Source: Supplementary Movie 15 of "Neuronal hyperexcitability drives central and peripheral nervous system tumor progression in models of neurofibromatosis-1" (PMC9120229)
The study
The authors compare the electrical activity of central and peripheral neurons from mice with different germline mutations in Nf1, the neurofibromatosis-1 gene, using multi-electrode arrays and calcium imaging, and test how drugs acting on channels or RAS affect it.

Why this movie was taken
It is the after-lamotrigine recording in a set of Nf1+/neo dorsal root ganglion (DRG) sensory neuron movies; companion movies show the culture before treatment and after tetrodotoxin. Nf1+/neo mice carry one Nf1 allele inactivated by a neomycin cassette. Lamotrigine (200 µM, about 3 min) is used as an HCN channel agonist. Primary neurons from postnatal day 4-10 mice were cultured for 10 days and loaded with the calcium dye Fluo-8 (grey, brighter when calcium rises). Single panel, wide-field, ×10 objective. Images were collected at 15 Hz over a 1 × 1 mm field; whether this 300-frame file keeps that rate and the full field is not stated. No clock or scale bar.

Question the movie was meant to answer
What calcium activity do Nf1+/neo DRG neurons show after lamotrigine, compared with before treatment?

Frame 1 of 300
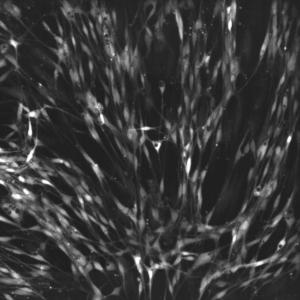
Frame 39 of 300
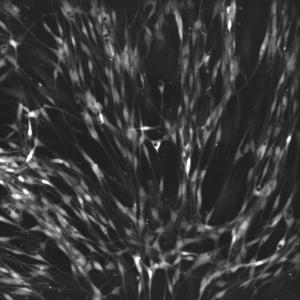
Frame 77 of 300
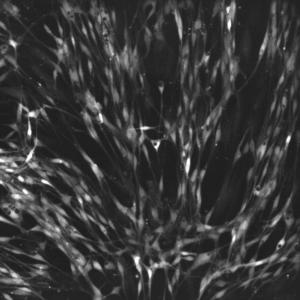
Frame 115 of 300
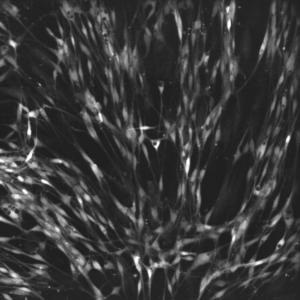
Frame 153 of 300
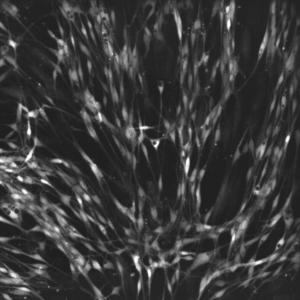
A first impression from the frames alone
A thick process loses nearly half its reach while its cell group is drawn toward the central soma. Seen: the process shortens by about 48 µm overall (if the field is 1 mm), fastest in frames 77-115, ends blunt and thickened, and has almost stopped by frame 229. The group and the rounded soma come about 16 µm closer, which rigid stage drift cannot produce. Established: a stretched process that loses its anchor recoils fast and then slows, while actin-driven withdrawal is usually much slower than this would be at 15 Hz. Inference: an adhesion probably failed under contractile tension along the stream. Reduced neurofibromin could raise contractility, and drug addition could loosen adhesion, but neither is tested here.

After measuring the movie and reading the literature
One spindle cell is drawn into its cluster
In one lamotrigine-treated sensory-nerve culture, one spindle-shaped cell slides roughly 40 µm into a neighbouring clump after a slow start, and its timing cannot tell active pulling from a delayed release of tension.

The mechanism is not settled: no marker, inhibitor, laser cut, vehicle control or clock is available, and the kinetic test I could run does not separate active pulling from delayed recoil.

The observation is real, as one event. At the upper-left edge of the cell stream, reach from the group's bright head to the tip falls from 25.4 to 14.4 px, about 85 to 48 µm if the field is 1 mm, and holds at three thresholds. Drift is smooth and cannot change pair distances. The group and the rounded soma come closer by 5.5 px from the lower cell and 8 px from the head. A kymograph shows a spindle-shaped body sliding in while its thin neck shortens; the body itself also shortens. It is better called a cell drawn into its cluster than a shrinking process. By shape it is a Schwann cell or fibroblast; that is untested.

Motion is slow at first, fastest around frames 100-120 and slower later. I first took this as evidence against recoil, but that exponential had to start at frame 1. With a free onset, recoil fits as well as a sigmoid against the head: 22.5 against 21.0, or 20.5 with a slope, with onset at frame 95 and time constant 90 frames. Against the lower cell, sigmoid plus slope is better, 19 against 31. Slow movement before onset also leans towards contraction. I put active contraction at 45% and delayed recoil at 35%.

The reader's speed argument rested on 15 Hz. The paper's traces last 3 min with slow peaks, and many Movie 13 transients last 10-40 frames, though others last 5-6. About 0.6 s per frame seems likelier, giving a peak near 23 µm/min, but this is inferred.

None of five other DRG movies contains a comparable translation (0 of 5; 1 of 543 spots above 5 px, and that was debris). Movie 15 shows 1.5-3 times more non-uniform motion, partly tracker error along aligned spindles. Its field differs from Movies 13 and 14, so no drug or genotype claim is possible.

Fig. 5, Fig. 7 and the supplementary pages opened do not show this motion. The nearest known result is adhesion failure with recoil and translocation in migrating cells (PMC6414652), with abrupt fibroblast tail retraction close behind. What remains new is only the setting: one cell, one movie.

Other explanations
1. Gradual or delayed adhesion failure, then damped recoil (close to the first reader), about 35%. For: delayed exponential fits as well against the head at all three thresholds (22-27 against 18-26 for sigmoid). Against: worse against the lower cell; slow motion precedes onset. No failure event is seen.
2. General contraction or peeling of the sheet as main cause, about 14%. For: Movie 15 has 1.5-3 times the non-uniform motion of the other five; soma approaches the group by 5-7%. Against: fitted field-wide strain only -0.5%, and this cell moves much further.
3. Lamotrigine- or Nf1-specific trigger, about 4%. 1 event, no vehicle control, different fields; untested.
4. Drift, focus or tracking artefact, about 2% (against).
Constant-speed retraction between a start and a stop fits worse (34 against head, 109-120 against lower cell).

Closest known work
Nearest: PMC6414652 (passages opened): trailing-edge adhesion failure gives sudden recoil and rapid translocation along fibres, citing tail-release recoil of chick fibroblasts on glass. Same: an elongated cell is pulled along its axis. Differs: deformable matrix and sudden onset; here the start is gradual.
PMC10881163 (passages opened): fibroblast tail retraction is irregular, abrupt and often passive. Same class of event; other setting.
PMC6627020 (passages opened): speed bursts as a deformed nucleus leaves a 3D pore. Same: episodic speed-up; differs: confinement.
PMC7490296, PMC11790904 (search openings only): saltatory soma translocation in neurons.
Left as new: only the setting, one cell in an Nf1+/neo DRG culture after lamotrigine. The lamotrigine-retraction search returned nothing on point.

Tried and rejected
Rejection of recoil from a frame-1 exponential was withdrawn after the delayed-onset fit. Dense optical flow gave implausible 20-45 px vectors in Movie 15. The first all-movie tracker returned nothing. Movie 15's 14 of 110 spots over 5 px is an overcount: 3 of 3 other hits inspected moved only about 2-3 px, mostly drift. Local brightness rises 11% against 4% field-wide, inseparable from crowding, so no calcium trigger is claimed.

